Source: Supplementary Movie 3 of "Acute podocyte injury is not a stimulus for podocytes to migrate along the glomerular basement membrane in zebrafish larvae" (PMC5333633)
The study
The authors use a drug-inducible injury model in living, transparent zebrafish larvae. Podocytes, the epithelial cells covering the capillaries of the kidney filter (glomerulus), express the bacterial enzyme nitroreductase fused to mCherry; it converts metronidazole (MTZ) in the water into a cell toxin. They then follow individual podocytes over time.

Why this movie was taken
To look closely at one podocyte and its major processes during treatment. The larva is of the Chet strain (about 4 days old in the related figure), in 5 mM MTZ. Green is eGFP under the wt1a promoter, in podocytes and parietal epithelial cells; mCherry is not shown. Not every podocyte carries the enzyme. Single panel: 3D reconstructions from two-photon z-stacks (79 µm deep, 1 µm steps) at separate time points, with the printed clock running from t=2h to t=12h. The first frame is a wide view and the last a close-up, so changes of viewpoint or zoom are not tissue movement. No scale bar is visible in the frames seen.

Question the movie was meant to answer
What happens, if anything, to the shape and major processes of a single podocyte during MTZ treatment?

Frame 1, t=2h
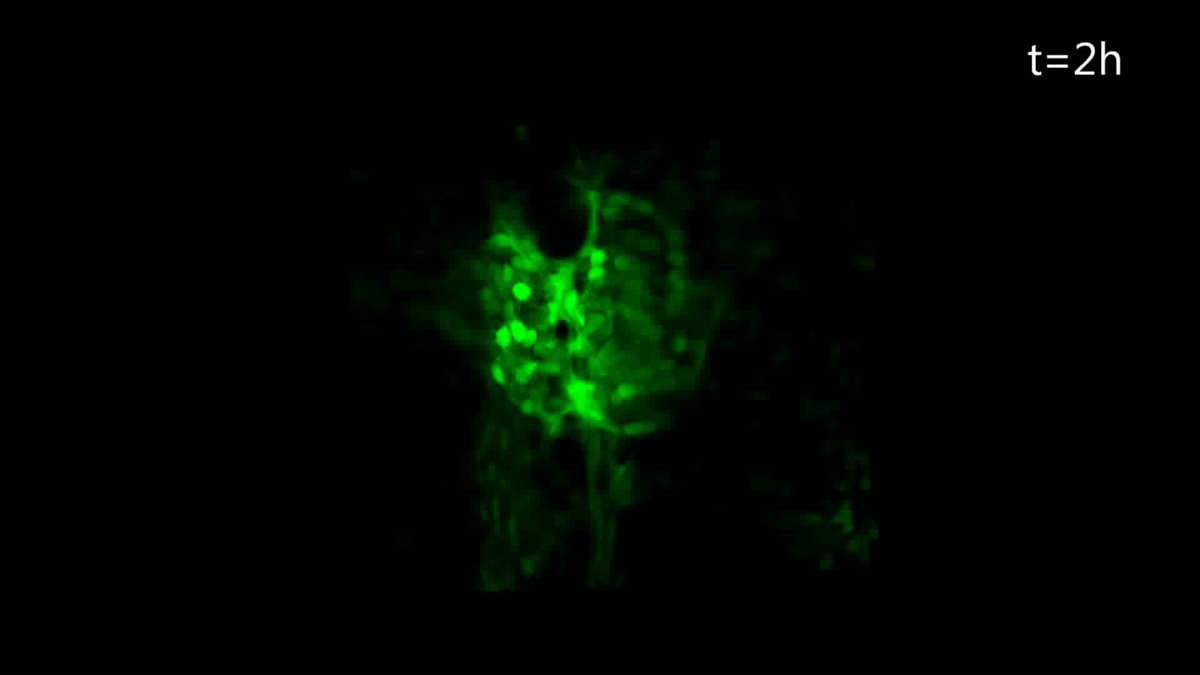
The larval kidney filter is a single glomerulus at the midline, where podocytes wrap blood-filled capillaries. Each podocyte sends major processes from its cell body; these branch into interdigitating foot processes, and the slit diaphragms between them, with the basement membrane and endothelium, retain plasma protein while fluid passes into Bowman's space. Parietal epithelial cells line the surrounding capsule. Podocytes are largely postmitotic, so their ability to hold on to the capillary, or possibly to move over it, matters greatly. The experiment tests this: nitroreductase turns MTZ into a toxin inside the cells carrying it, and the question is whether a podocyte keeps, retracts or remodels its major processes.

At 2 h in MTZ, the glomerulus still holds together as a compact tuft. wt1a-driven eGFP fills many rounded cell bodies, packed around unlabelled gaps that are probably capillary lumens, and a thin curved rim along one side is probably parietal epithelium. Expression or imaging depth may explain why one half is dimmer. I see no clear detachment or gross collapse, but there is no pre-drug frame, and the rounded bright cells could be normal cell bodies. Individual major processes are not resolved at this scale, and without mCherry we cannot tell which podocytes carry the enzyme.

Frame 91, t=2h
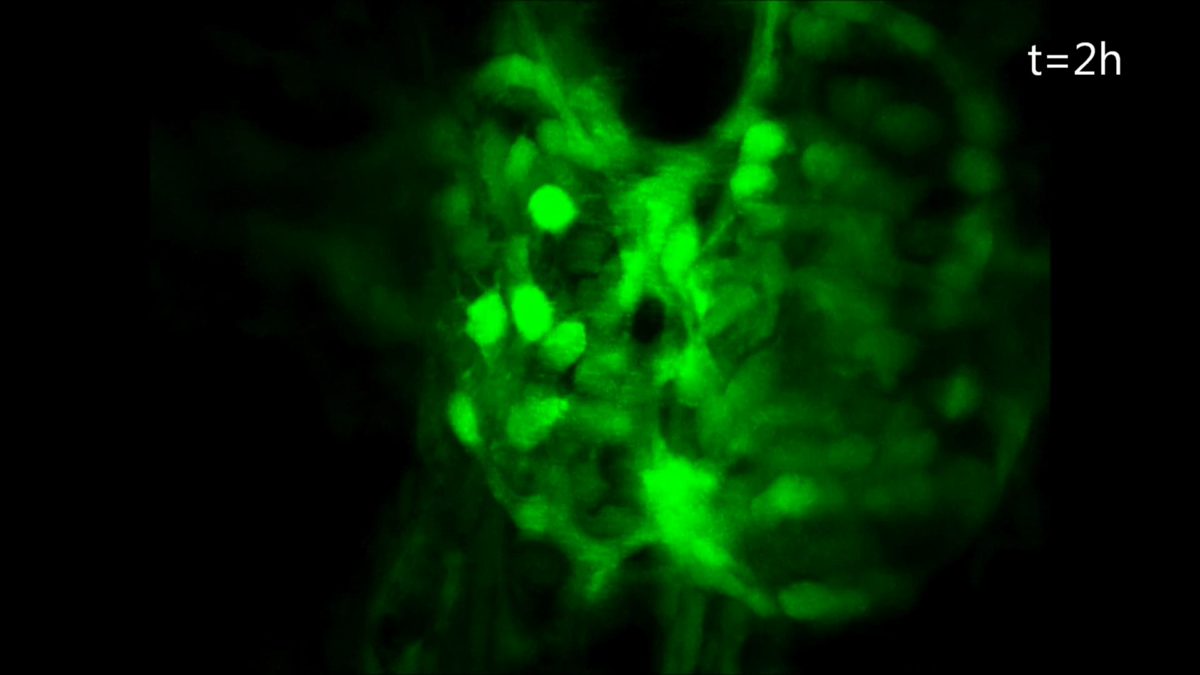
No biological time has passed: this is the same 2 h volume seen closer, so the tissue has not grown or spread. What the closer view adds is the state of single podocytes early in treatment. Several strongly eGFP-positive cell bodies sit on the outer part of the tuft, and at least one sends out short, thin projections, probably the beginnings of major processes reaching toward the capillaries. That refines my earlier remark that no processes could be resolved. A neighbouring cell looks round and smooth; it could be rounding up under toxin, or its processes may simply be too thin or dim to see.

The cells differ widely in brightness, probably reflecting uneven wt1a promoter activity and imaging depth. Brightness therefore says nothing about which cells carry nitroreductase. These cell outlines give the baseline for judging whether processes later retract, persist or move.

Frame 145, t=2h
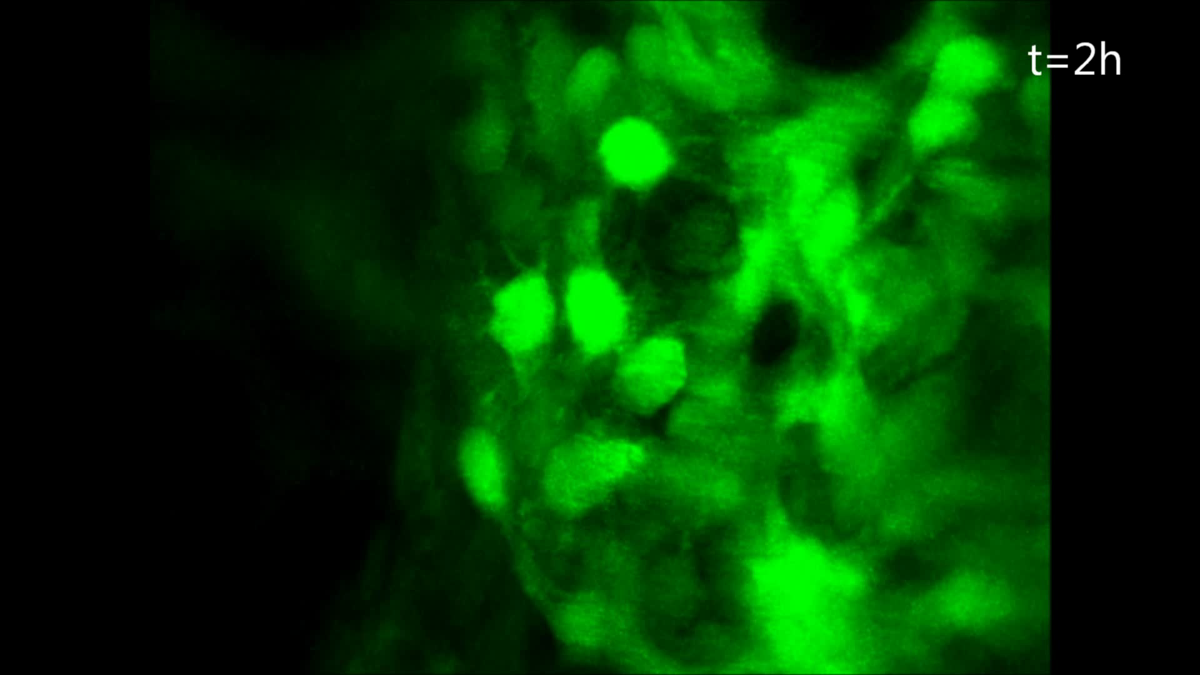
The clock still reads 2 h, so no podocyte has moved or changed shape; the view has only moved closer within the same volume. At this magnification, the outermost of a cluster of strongly eGFP-positive cells, probably podocytes, has several thin projections on one side and a tapering extension on the opposite side. This strengthens the view that it still has processes early in treatment, probably supported by microtubules and intermediate filaments, as known for podocyte major processes elsewhere.

Faint strands also lie beside the round, smooth cell, across a dim area that may be a capillary loop. If they belong to that cell, its roundness is less likely to mean toxin-induced retraction, but they could come from neighbours or be scan-line streaks. Foot processes are too fine to resolve here, so their state is unknown. Whether these extensions persist, shorten or shift can only be judged at later times.

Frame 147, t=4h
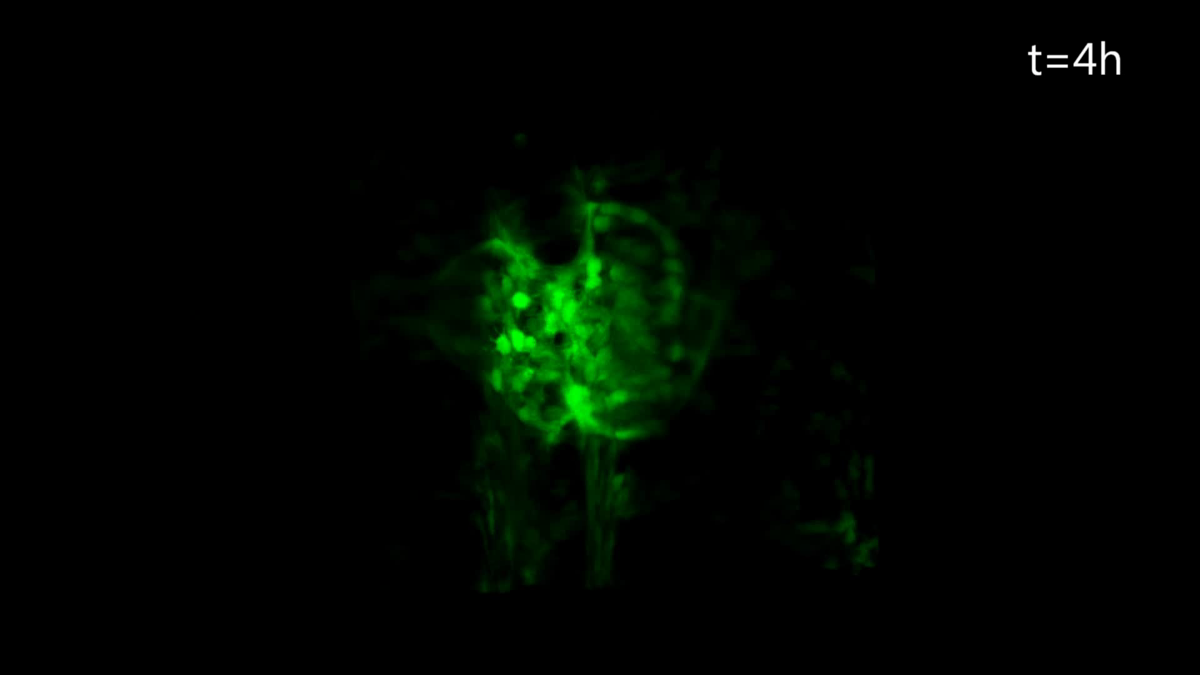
After about two more hours in MTZ, the glomerulus still holds together, with its podocytes in much the same arrangement. The solitary round, strongly eGFP-positive cell, the nearby cluster of three and the small dark gap, probably a capillary lumen, keep their relative positions from 2 h. None of these bright cells has obviously detached or been lost, so gross injury is not yet evident. In similar nitroreductase models, the toxin must build up and damage DNA before cells die, so this could be a lag phase, or these cells may lack the enzyme.

The outermost cell of the cluster still has a spiky outline, suggesting some projections persist, but this wide view cannot show whether major processes have shortened, branched or shifted. The beaded arc around the dimmer half is probably the cells of the capsule wall, though peripheral podocytes could contribute. The smaller, dimmer tuft reflects the zoomed-out view, not shrinkage.

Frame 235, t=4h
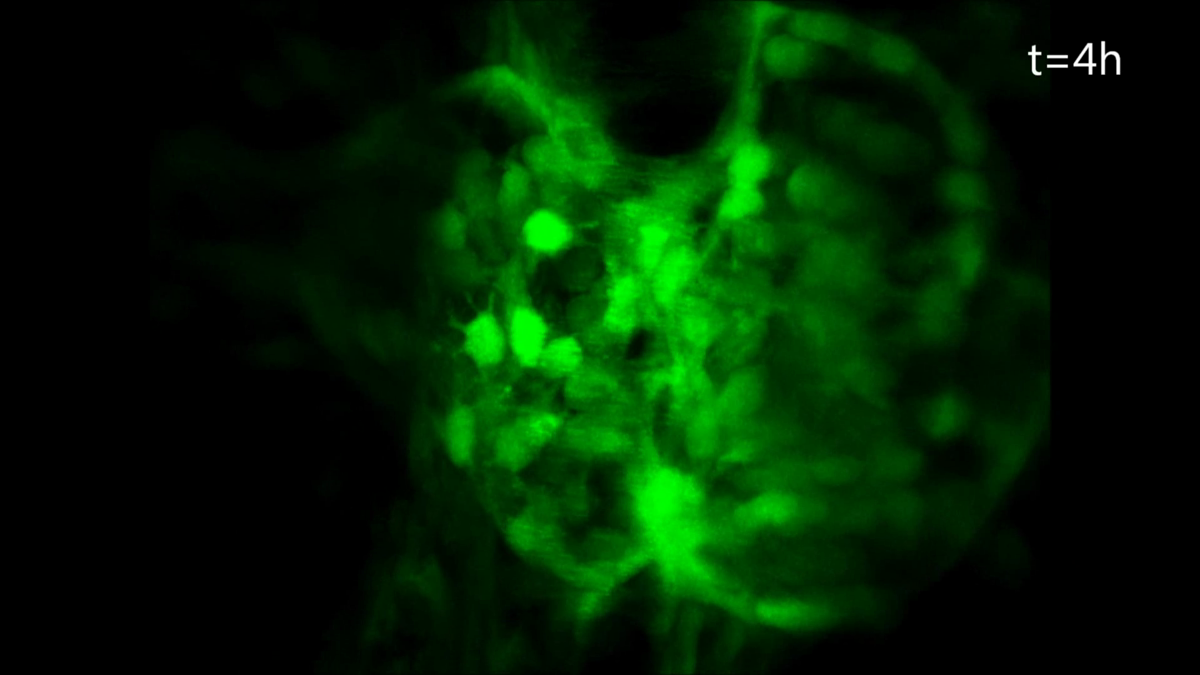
The clock still reads 4 h, so no podocyte has moved or grown; the closer view shows that some podocytes still hold extended processes after four hours in MTZ. The outermost cell of the cluster of three has several thin projections fanning from its outer side, much as at 2 h, so wholesale retraction has not happened in this cell. Whether individual projections have lengthened, shortened or been replaced cannot be judged at this magnification.

The solitary round cell now shows a short, thin strand on the side facing the tuft's centre, along the edge of a dim area that is probably a capillary loop. If the strand is its own, this further weakens the idea that the cell has rounded up under toxin. Fine bright specks near the cells below the cluster could be vesicles, process tips or early blebs, and I cannot tell which.

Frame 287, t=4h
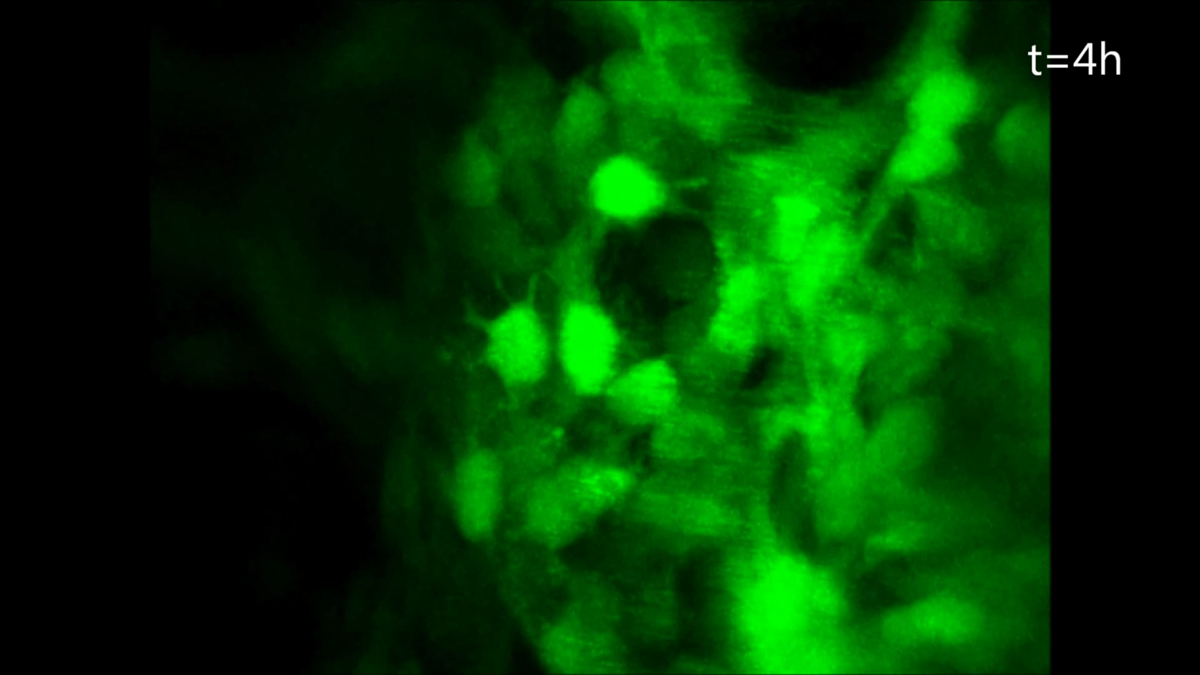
At 4 h in MTZ, the outermost podocyte of the cluster still holds a branched-out shape; the clock has not advanced, so the closer view adds detail but no cell behaviour. Its thin projections leave the cell body at several angles: a strong, forked one toward the capsule, two toward the end of the tuft where the round cell sits, and a tapering one on the opposite side. These leave in nearly the same directions as at 2 h, and the capsule-facing one is at least as distinct as then. Projections that last two hours or more are more likely to be major processes than short-lived filopodia, though replacement in the same place cannot be excluded. Nothing has been withdrawn from this cell so far.

The solitary round cell now appears to have two short strands facing the tuft's centre, not one. They run nearly along the scan lines, and a gap separates the upper one from the cell body, so ownership remains uncertain. The jagged edges of some neighbours probably reflect motion during scanning, perhaps from the heartbeat, and should not be read as blebbing. I see no clear rounding up or detachment.

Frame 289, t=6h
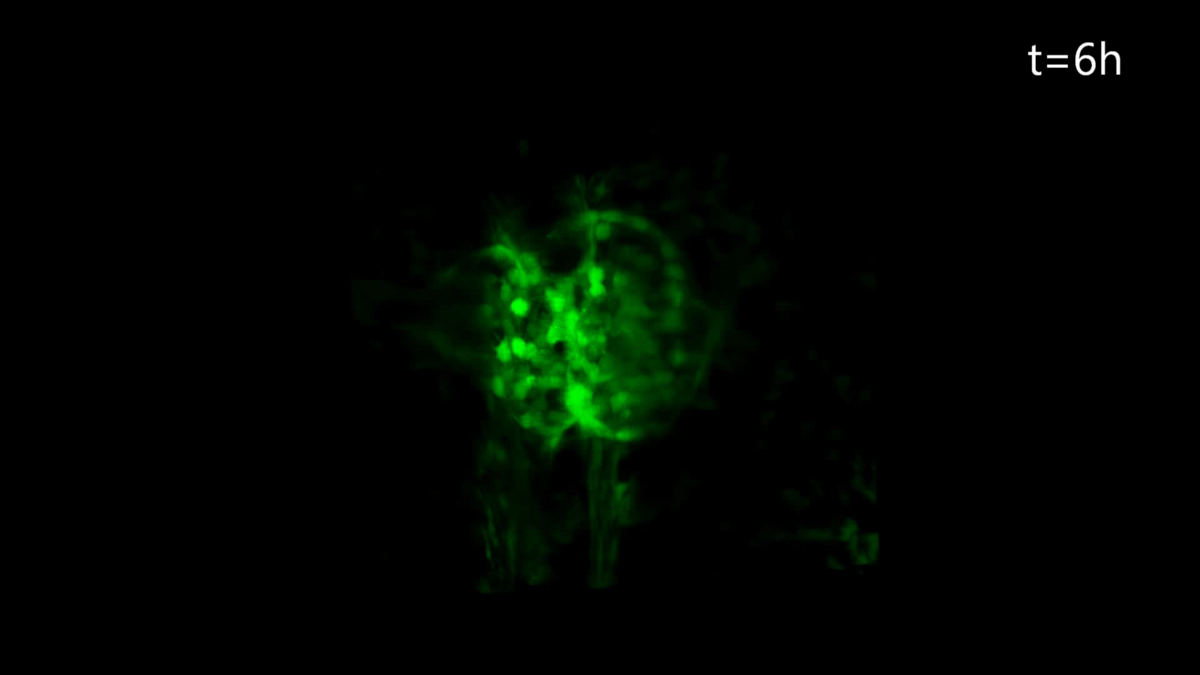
By 6 h in MTZ, the same podocytes are still attached to the glomerulus, so no gross loss has begun among the cells we can recognise. The solitary round cell and the neighbouring cluster of three keep roughly the positions they had at 2 h and 4 h, which argues against long-distance movement of these cell bodies, though a shift of a cell width or less would be hard to see at this scale. They also remain strongly eGFP-positive. Because eGFP is probably free in the cytoplasm here, a cell whose membrane had ruptured should lose it, so these cells are probably intact. That fits either a lag before injury or absence of the enzyme in these cells.

The beaded arc around the dimmer half, probably the capsule's parietal cells, is still continuous enough to suggest an intact capsule wall. The outermost cell's projections are not resolved in this wide view, so process retraction or remodelling between 4 and 6 h remains open.

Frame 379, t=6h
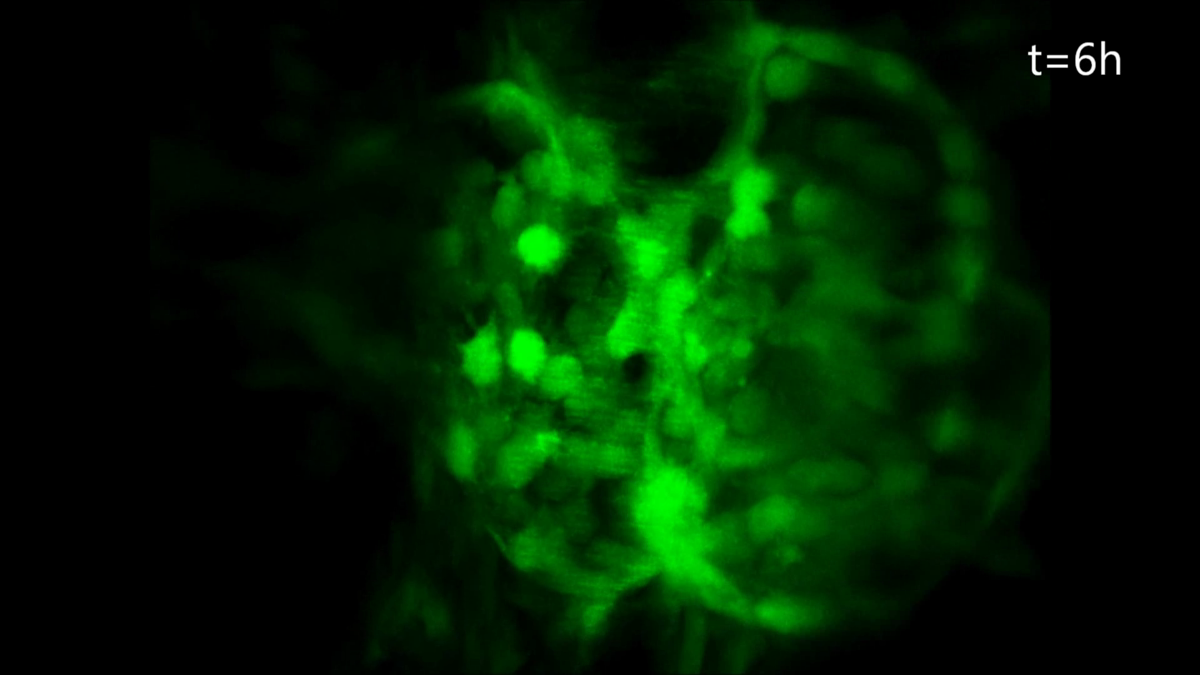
At 6 h in MTZ, the outermost podocyte of the cluster of three has begun to lose its processes. The forked projection that faced the capsule at 4 h is now only a short stub, while two projections on the side toward the round cell's end of the tuft still leave in about the same directions as before. The clock has not advanced within this volume, so the loss happened between the 4 h and 6 h scans. A change in viewing angle is an unlikely cause, because the neighbouring projections are still seen and the surrounding cells keep their spacing. The cell has not become a sphere, so it is dropping processes one at a time rather than rounding up at once. Retraction would do this, and so would breakage of that one process.

The solitary round cell now seems to send a fine strand curving over the edge of the dim area, probably a capillary loop, toward the tuft's centre. Because it bends away from the scan lines, a real process is more likely than a streak. That fits a podocyte whose raised cell body is tethered to the capillary by slender processes, so a round body alone is poor evidence of toxicity. Foot processes remain unresolved, so subtler injury is possible.

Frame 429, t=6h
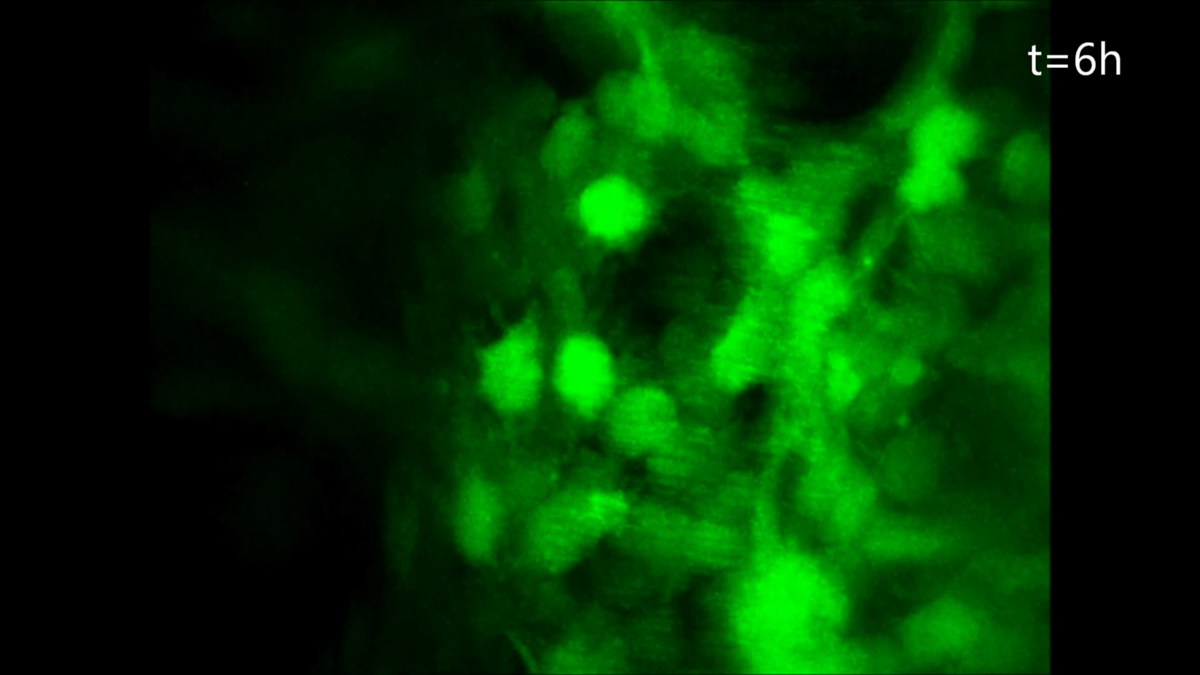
No biological time has passed: the podocytes are the same ones at 6 h in MTZ, seen closer, so nothing has moved or grown. The closer view confirms a partial loss in the outermost cell of the cluster. Two projections remain on the side toward the round cell's end of the tuft, one of them now broad at its base, and fainter strands persist on the opposite side. Toward the capsule, where a forked process stood at 4 h, only a blunt corner of the cell is left. No free fragments lie on that side, which fits withdrawal into the cell body better than breakage at this stage. Its immediate neighbour is smooth and oval, as it was at 2 h and 4 h, so that shape is not a new sign of injury.

On the opposite side of the central core, a slender strand carrying one bright bead runs from a pair of touching eGFP-positive cells toward the core, beside a narrow dark gap that is probably a capillary lumen. It may be a major process with a local swelling, or simply the edge of a cell lining the gap. A single bead is not evidence of fragmentation. The pair could be two neighbours or one lobed cell, and one time point cannot show division.

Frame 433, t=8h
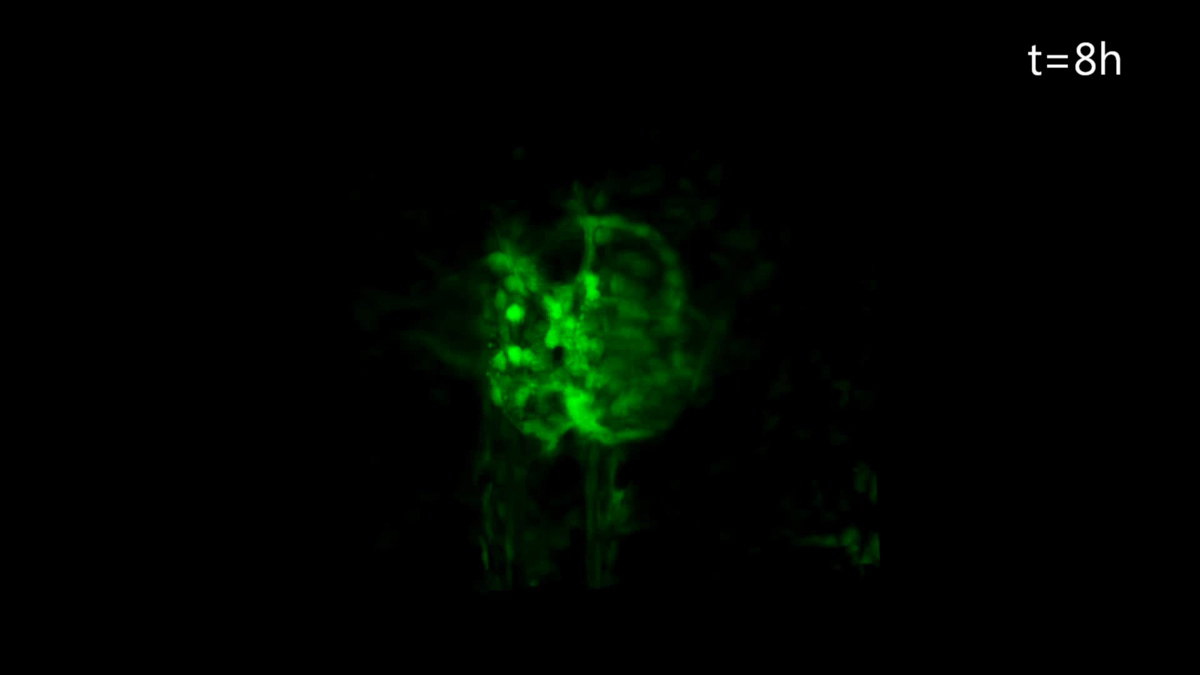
After 8 h in MTZ, the glomerulus is still one coherent tuft, and the podocytes we have been following appear to have stayed on it. The solitary round cell, the cluster below it and the small dark gap beside the core keep their relative positions, and the two brightest cells still hold their eGFP. At least these cells have therefore probably not ruptured, which again fits either a lag before injury or absence of the enzyme.

The brighter half now looks granular, with fine specks along its outer edge and core. These could be early blebs or fragments from injured neighbours, but process tips or a sharper rendering would look the same at this scale.

The capsule's probable parietal cells form a largely continuous arc, with a dark crescent, probably Bowman's space, inside its upper part. This view cannot show whether that space has widened, or whether the outermost podocyte's projections have survived since 6 h.

